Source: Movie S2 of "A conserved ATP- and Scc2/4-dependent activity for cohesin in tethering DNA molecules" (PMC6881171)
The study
The authors purify budding yeast cohesin (Smc1, Smc3, Scc1, Scc3) and its loader Scc2-Scc4, and use DNA curtains and optical tweezers to test what the complexes do on single DNA molecules. There are no cells in the movie.

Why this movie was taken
It belongs to the DNA curtain experiments. λ-DNA molecules (48.5 kb) are anchored at both ends, held stretched side by side above a lipid bilayer in a flow cell, and imaged by TIRF microscopy. DNA is stained with YOYO-1 (green); cohesin carries quantum dots bound through an HA tag on Scc1 (magenta). Labelled cohesin is flowed in at low salt with ATP; the protocol also adds Scc2-Scc4, though the movie legend does not list conditions. Three panels show the same field: apparently merge (left), cohesin (middle), DNA (right). The printed clock runs from 0:04 to 24:19 min, about 5 s per frame. No scale bar; the dotted lines and the label "1" are not explained.

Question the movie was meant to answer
Where does the cohesin signal appear relative to the DNA, and does the arrangement of neighbouring DNA molecules change over time?

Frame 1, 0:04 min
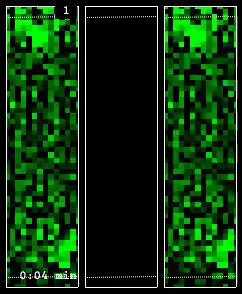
Cohesin is a ring-shaped ATPase: Smc1 and Smc3 join at a hinge, their ATPase heads are bridged by Scc1, and Scc3 binds Scc1. In cells it holds sister chromatids together and helps fold chromosomes. Scc2-Scc4 stimulates its ATPase and promotes its loading onto DNA. Here those activities are reduced to purified protein and λ-DNA molecules tethered at both ends, so each DNA is a fixed-length track with some thermal slack, lying near its neighbours. Cohesin could bind and stay put, slide along one DNA, or bridge two. Because the ends are fixed, bridging should show as neighbouring DNAs drawn together between their anchors, with Scc1-linked quantum dots where they meet. Low salt should favour retention of electrostatically bound complexes.

At 0:04 no cohesin is detectable: the quantum dot panel is empty, so any later signal can be read as arrival. YOYO-1 does not yet resolve individual DNAs. It gives a grainy background with brighter patches near the two ends, inside the dotted lines that probably mark the anchoring positions. The DNA may be only weakly stained so far, with the contrast stretched to noise, so this frame cannot establish the starting spacing of the molecules, and the patches should not be read as DNA clusters.

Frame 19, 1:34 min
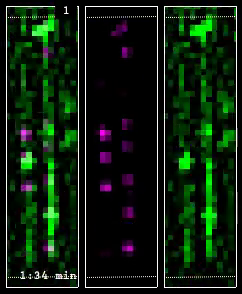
Cohesin is now loading onto the DNA. The first Scc1-linked quantum dots appear at about 0:34, and by 1:34 roughly ten spots lie in two columns that match two DNA molecules emerging in the YOYO-1 signal, probably as more dye binds. This alignment argues for DNA binding rather than random sticking to the bilayer.

Many complexes hold their position once bound: one near the middle of the more strongly stained DNA stays within about a pixel from 0:34 on. Others are less settled. Near the lower end of the neighbouring DNA, signal shifts between nearby sites and then almost vanishes, which could be sliding, dissociation and rebinding, or quantum dot blinking.

The two DNAs remain separate and parallel, giving the starting spacing missing at 0:04, so cohesin is bound without visible bridging. A bright YOYO-1 patch coincides with cohesin on the weaker DNA, but a similar patch without cohesin came and went earlier, so it is not evidence of compaction.

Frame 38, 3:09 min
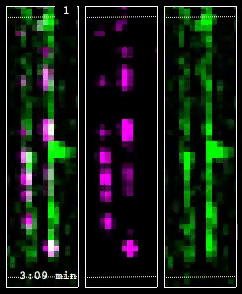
Cohesin keeps loading, mostly without visible travel. Scc1-linked quantum dots build up on both DNAs, including new signal on the upper part of the more strongly stained molecule by 2:39 and low on its neighbour by 3:09. Several occupied sites brighten while others fade, so contrast scaling alone cannot explain the change; more complexes probably join the same unresolved spots, though blinking contributes. The complex near the lower end of the stronger DNA holds its place, whereas a spot above it is lost early on. On the weaker DNA, a bright spot appears by 2:24 just above a dim one, which could be a short slide or a new arrival.

The DNAs remain parallel at about the same spacing, so binding still precedes any visible bridging. A compact YOYO-1 mass beside the stronger DNA appears low at 2:04 and near the middle from 2:24. It carries little cohesin signal at 3:09 and projects away from the neighbour. It may be a passing or captured DNA fragment; it is not evidence of pairing or cohesin-driven compaction.

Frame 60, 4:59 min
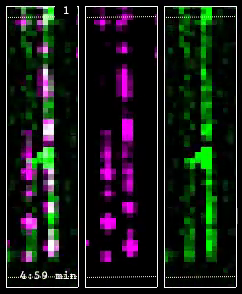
Cohesin continues to load while a piece of DNA makes intermittent contact between the two tracks. The YOYO-1-rich mass stays attached near the middle of the stronger DNA but changes direction: it pointed away at 3:09, reaches the neighbour at about 3:39 to 3:44 and 4:04 to 4:14, appears separated at 4:24 and 4:39, then extends toward it again at 4:59. It meets the neighbour at the DNA-rich patch that has been there since about 1:24, so each track has its own patch. That behaviour favours a tethered DNA fragment or loose end swinging by thermal motion over my earlier "passing" fragment. Scc1-linked signal lies on both DNAs near the contact, and rises on the stronger DNA's patch from about 3:34, so cohesin could be holding the fragment or catching it briefly, but little cohesin signal fills the gap, and chance overlap remains possible.

The two long DNAs keep their spacing until the last frame, when the weaker DNA's upper half edges inward, so this is not yet stable pairing of the tracks. Elsewhere, cohesin gains persistent sites near the lower end of the weaker DNA and low on the stronger one, while the established lower complexes stay put. Mid-molecule signal on the weaker DNA redistributes, through sliding, exchange or blinking.

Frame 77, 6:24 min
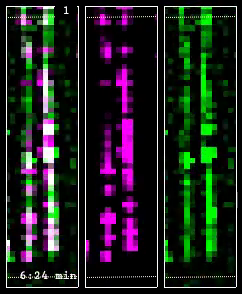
The weaker DNA has moved closer to its partner along its upper half, the first lasting change in spacing. Its YOYO-1 track steps inward at about 4:59 to 5:04, as the DNA arm touches it, and stays there, leaving the upper spacing roughly a fifth smaller while the lower halves are unchanged. The arm itself lets go by 5:09, so a contact too faint to see, perhaps higher up, or a redistribution of slack probably keeps the DNA displaced.

The two DNA-rich patches remain, one on each track and nearly opposite. The weaker DNA's patch was already there by about 1:24, so it need not be a captured piece of the swinging mass. The patches nearly meet again at about 5:44 to 5:59 and 6:14 to 6:19, so the contact is still intermittent. Scc1-linked signal on the stronger DNA's patch weakens around 4:59 to 5:14, then climbs from 5:29 to a lasting high level by 5:49 and begins to project into the gap. Visible cohesin therefore built up on DNA that was there before it; it may favour sites offering several DNA segments, but local DNA density alone could explain this.

Loading also continues elsewhere: the lower cluster on the stronger DNA widens and persists, while new signal appears high and low on its neighbour.

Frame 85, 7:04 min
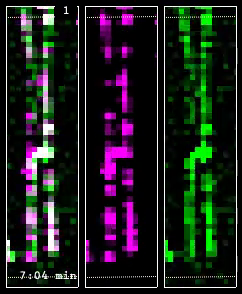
Cohesin now occupies a DNA connection between the two tracks, the strongest sign of bridging so far, and the weaker DNA has stepped toward its partner just before it. Between 6:29 and 6:34 that DNA shifts inward along almost its whole length, including the lower half that had not moved before, and cohesin moves with it. The YOYO-1-rich patches then join at 6:44. Scc1-linked signal, already projecting from the stronger DNA, crosses the gap at 6:44 to 6:49; both signals thin at 6:54 and are continuous again at 7:04. Because the step comes before the visible link, the connection probably did not start the approach: a linker already in place but too faint to see, or a shift of slack, could have brought the patches within reach, with cohesin then holding segments together. Cohesin could also simply have coated a fragment that reconnected by thermal motion.

The step is small, about a tenth of the starting spacing in the lower half, and the tracks remain apart on either side of the junction, so this is local bridging, not pairing along their length. Cohesin flanking the junction on the stronger DNA has dimmed, starting by 6:39, before the link appeared; sliding, unbinding and blinking are all possible.

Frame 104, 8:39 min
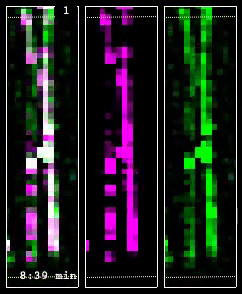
Cohesin is coating the stronger DNA almost end to end, while its neighbour keeps discrete occupied sites. Scc1-linked signal fills in above the junction from about 7:19, then spreads through the gap below it between 7:54 and 8:39, reversing the dimming noted at 7:04. The weaker DNA's spots do not fill in alongside it, so contrast scaling alone is unlikely. New loading, sliding from occupied sites or both could close the gaps; the stronger track may also contain more DNA.

The central connection persists but thins: cohesin spans it until 7:54, recedes from the gap by 8:09, and the DNA-rich patches barely touch at 8:39. The linking DNA may be rearranging under thermal motion rather than tightening. A possible second contact forms near the upper end, where cohesin on the two tracks becomes nearly continuous from 7:54. Just below it, faint YOYO-1 signal from the weaker DNA leans toward its partner, consistent with local bridging, though slack could do the same. The lower halves remain separate.

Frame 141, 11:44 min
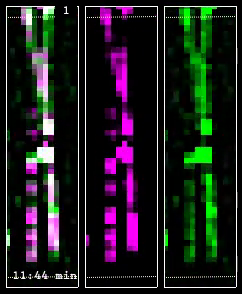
Cohesin-bound DNAs are drawing together below an upper contact, but they have not yet paired. Around 9:19 to 9:34 the upper part of the weaker DNA swings inward, and the spacing of the upper halves falls to about half its starting value. Scc1-linked signal was already near this upper contact by 7:54 and sits on the side of the stronger DNA where the neighbour leans in. Cohesin probably holds the first contact, and thermal motion then brings adjacent segments close enough to capture.

The hold is not yet secure. The weaker DNA still bows away between the upper contact and the central junction at 11:04 to 11:14, and dim Scc1-linked spots mark its separate path just above the junction throughout. At 11:44 the two briefly form a fork, with little YOYO-1 left on that path, but a slack segment swinging inward between two tethering points could look the same, so persistence matters.

The central DNA link has been back since 9:09, so its thinning was temporary. The lower halves remain apart despite plentiful cohesin, so occupancy alone does not ensure pairing. The near-continuous coat on the stronger DNA has also broken: signal above the junction has thinned by 10:14 and a gap there deepens by 11:44, while signal just below it weakens, through sliding, unbinding or blinking.

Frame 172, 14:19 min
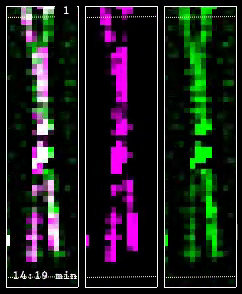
Cohesin-bound DNAs have now snapped together from the upper fork to the central junction. Until 13:09 the weaker DNA keeps a separate path, with dim Scc1-linked spots just above the junction, and the upper spacing even relaxes slightly after 11:44. Then the closure takes about ten seconds: the YOYO-1 track and its DNA-rich patch jump inward between 13:09 and 13:14, and the cohesin spots above, at and just below the junction are inward by 13:19. The contact holds to 14:19, when YOYO-1 shows a single, still slightly broad, stem below the fork.

Cohesin's spots shift sideways with little change in height, so they are carried by the DNA rather than sliding along it. Signal on the stronger DNA also shifts toward its partner as the gap closes, suggesting mutual tension across cohesin-held contacts. So abrupt and so extended a move fits slack DNA being captured at a new contact, after which neighbouring segments fall within reach, better than slow advance of a fork; the movie cannot show whether ATP hydrolysis drives it.

The closure also pulls on the DNA below the junction: there the weaker DNA steps inward at the same moment and some cohesin signal enters the gap, but the lower ends keep their spacing and most of the lower halves remain apart.

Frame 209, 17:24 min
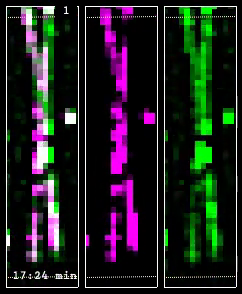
Cohesin-held pairing is persisting and tightening slightly rather than spreading. From the upper fork to the central junction the two DNAs stay together for three more minutes, longer than the earlier brief contacts, so a chance collapse of slack DNA is less likely. The paired stretch still breathes: its YOYO-1 signal broadens around 15:19, narrows by 15:54 and stays near that narrower width to 17:24. Several cohesin contacts probably share the load, letting segments between them fluctuate without releasing the pair.

Scc1-linked signal also changes locally. It becomes continuous through the junction around 15:54, only briefly, and refills the stronger DNA just below it, through loading, sliding or quantum dots becoming visible again. Staggered spots still lie on the weaker DNA's side near the junction, so the two molecules are close but not fully merged there. The lower halves remain apart, with only unsteady cohesin signal crossing the gap. Tension from the fixed lower ends may keep those segments beyond capture range.

The bright spot away from the tracks arrives at 17:09 in both channels and then stays fixed; it is probably a cohesin-DNA particle or quantum dot cluster stuck to the surface, and says nothing about pairing.

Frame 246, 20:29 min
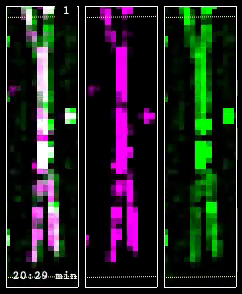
Cohesin-held DNAs have closed into a tighter, straighter stem, again in an abrupt step. Between 17:24 and 17:29 the staggered Scc1-linked spots on the weaker DNA's side jump inward, around and above the central junction, and the DNA-rich patch there moves with them. The rest of the stem follows more gradually, up to the fork by about 18:24, and nearly all of the cohesin signal lies in one straight column through 20:29. YOYO-1 narrows with it, so the DNA itself has closed up. Additional cohesin contacts probably trap segments each time thermal motion brings them together, limiting the stem's breathing; balanced tension from the four anchors would straighten it.

Just below the junction, cohesin crosses the gap more consistently from about 17:49, apart from a dip near 19:29, the two DNAs there draw somewhat closer, and by 20:29 the signal has shifted toward the stronger DNA. This may be the start of downward zipping. Cohesin also fills in along the weaker DNA's lower arm, yet the arms remain apart, so anchor geometry probably still opposes pairing there.

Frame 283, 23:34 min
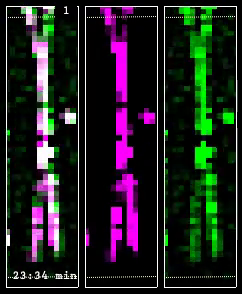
Cohesin now holds the paired DNAs in a near-steady state, with pairing stalled at the lower fork rather than zipping down, so the start I suggested at 20:29 is not borne out. Scc1-linked signal still crosses just below the junction, and it extends up the stronger DNA to meet the stem from 20:59 to 22:34, but a narrow break is back by 23:34 and the lower arms keep their spacing. Tension rising toward the fixed ends probably balances capture there.

The upper fork does advance a little. At 21:49 cohesin fills a new position on both sides of the fork and keeps it, and the DNAs just above the fork come closer, so a contact has probably been added at the upper end of the stem.

Within the stem, small cohesin gaps deepen by 23:34, through unbinding, sliding or quantum dot loss, yet the DNAs stay together, as expected if many contacts share the load. DNA-rich masses touch the stem at 20:34, 21:04 and 21:19 and the stronger lower arm at 21:29 to 21:39, either several molecules or one moving along the flow cell. None is kept for more than about ten seconds, so cohesin-coated DNA does not hold every DNA that brushes against it.

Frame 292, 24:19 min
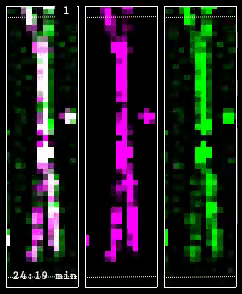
Cohesin keeps the two DNAs joined in the same near-steady arrangement to the end of the movie: one stem from the upper fork to just below the central junction, with separate arms beyond it. Scc1-linked signal dimly closes the break below the junction by 23:54 and stays connected to 24:19, but the lower fork does not advance. This fits blinking or local exchange at a held contact better than renewed zipping. Small dim sites within the stem also come and go without the DNAs parting, as expected if many contacts share the load.

Cohesin signal at a long-occupied site near the lower end of the weaker DNA brightens and widens from about 23:49, yet the arms keep their spacing, so occupancy without close approach still does not pair them.

Overall, cohesin bound first and pairing followed in steps over minutes, then persisted for about eleven more. That supports cohesin bridging DNAs, but this movie alone cannot show whether single complexes or clusters hold them, or whether ATP or Scc2-Scc4 is required.

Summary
Cohesin, an ATPase ring, binds DNA and can hold two DNA segments together. Here it meets λ-DNAs fixed at both ends, whose middles move thermally within limited slack. No cohesin is detectable at 0:04. Scc1-linked quantum dots appear by about 0:34 and accumulate on two separate DNAs, many staying in place. A DNA-rich mass on the stronger DNA touches the neighbour intermittently from 3:39. The DNAs then approach in steps. The weaker DNA's upper half moves inward at about 4:59 to 5:04, nearly its whole length shifts at 6:34, and a cohesin-coated DNA link appears at 6:44. By 8:39 cohesin nearly coats the stronger DNA. Below an upper contact, the spacing falls to about half by 9:34. Between 13:09 and 13:19 the DNAs snap together from the upper fork to the central junction, carrying cohesin sideways with them. A second step at 17:29 tightens the stem, which persists to 24:19, while the lower arms remain apart. Cohesin contacts probably catch segments that thermal motion brings close.

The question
The movie answers this clearly for location and for change in arrangement, but only partly for cause. Cohesin appears mainly along the DNAs, first as discrete sites, later also as continuous stretches, and at the junction between them (6:44, 8:39). Neighbouring DNAs do change: they keep their starting spacing to about 4:54, are linked locally from 6:44, pair above the junction at 13:14, and are still paired at 24:19. Cohesin binding precedes pairing, and pairing lasts about eleven minutes, which supports bridging. Movies S1 and S3 of the same paper show the same order in two more pairs, one closing over about 25 s (S3) and one over minutes (S1). However, none is a cohesin-free, ATP-free or loader-free comparison, and the starting spacing is unreadable at 0:04.

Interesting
1. Cohesin occupies both lower arms, yet they never pair (8:39 to 24:19). Binding alone may not suffice; proximity and slack may also be needed. In Movie S1 the stem reaches close to the anchors at both ends, so fixed ends need not always stop pairing. The observation is firm; the tension explanation is moderate at best. Vary DNA extension and spacing with two tweezer-held DNAs.

2. A DNA-rich patch on each track marks the first lasting link (6:44 onward), and cohesin builds up on the stronger DNA's patch after its DNA is present. Such sites may seed pairing, or simply offer more binding sites; later DNA masses touched the stem and were not kept (20:34 to 21:39). Confidence is low. Add separately labelled short DNA, with and without cohesin, and measure where pairing starts.

3. Pairing advances in jumps of five to ten seconds (13:14, 17:29) and survives fluctuating cohesin gaps. Many contacts, rings or clusters may share the load. Yeast cohesin forms exchanging, DNA-bridging clusters favoured by low salt [PMC7875533], whereas DNA-bound fission yeast cohesin topologically captured a second DNA only if it was single-stranded [PMC5786502], so clusters are a real alternative to single rings. Confidence is moderate for shared load, low for mechanism. Count complexes with a non-blinking dye, then cleave Scc1, raise salt, or use ATPase mutants, and watch for parting.

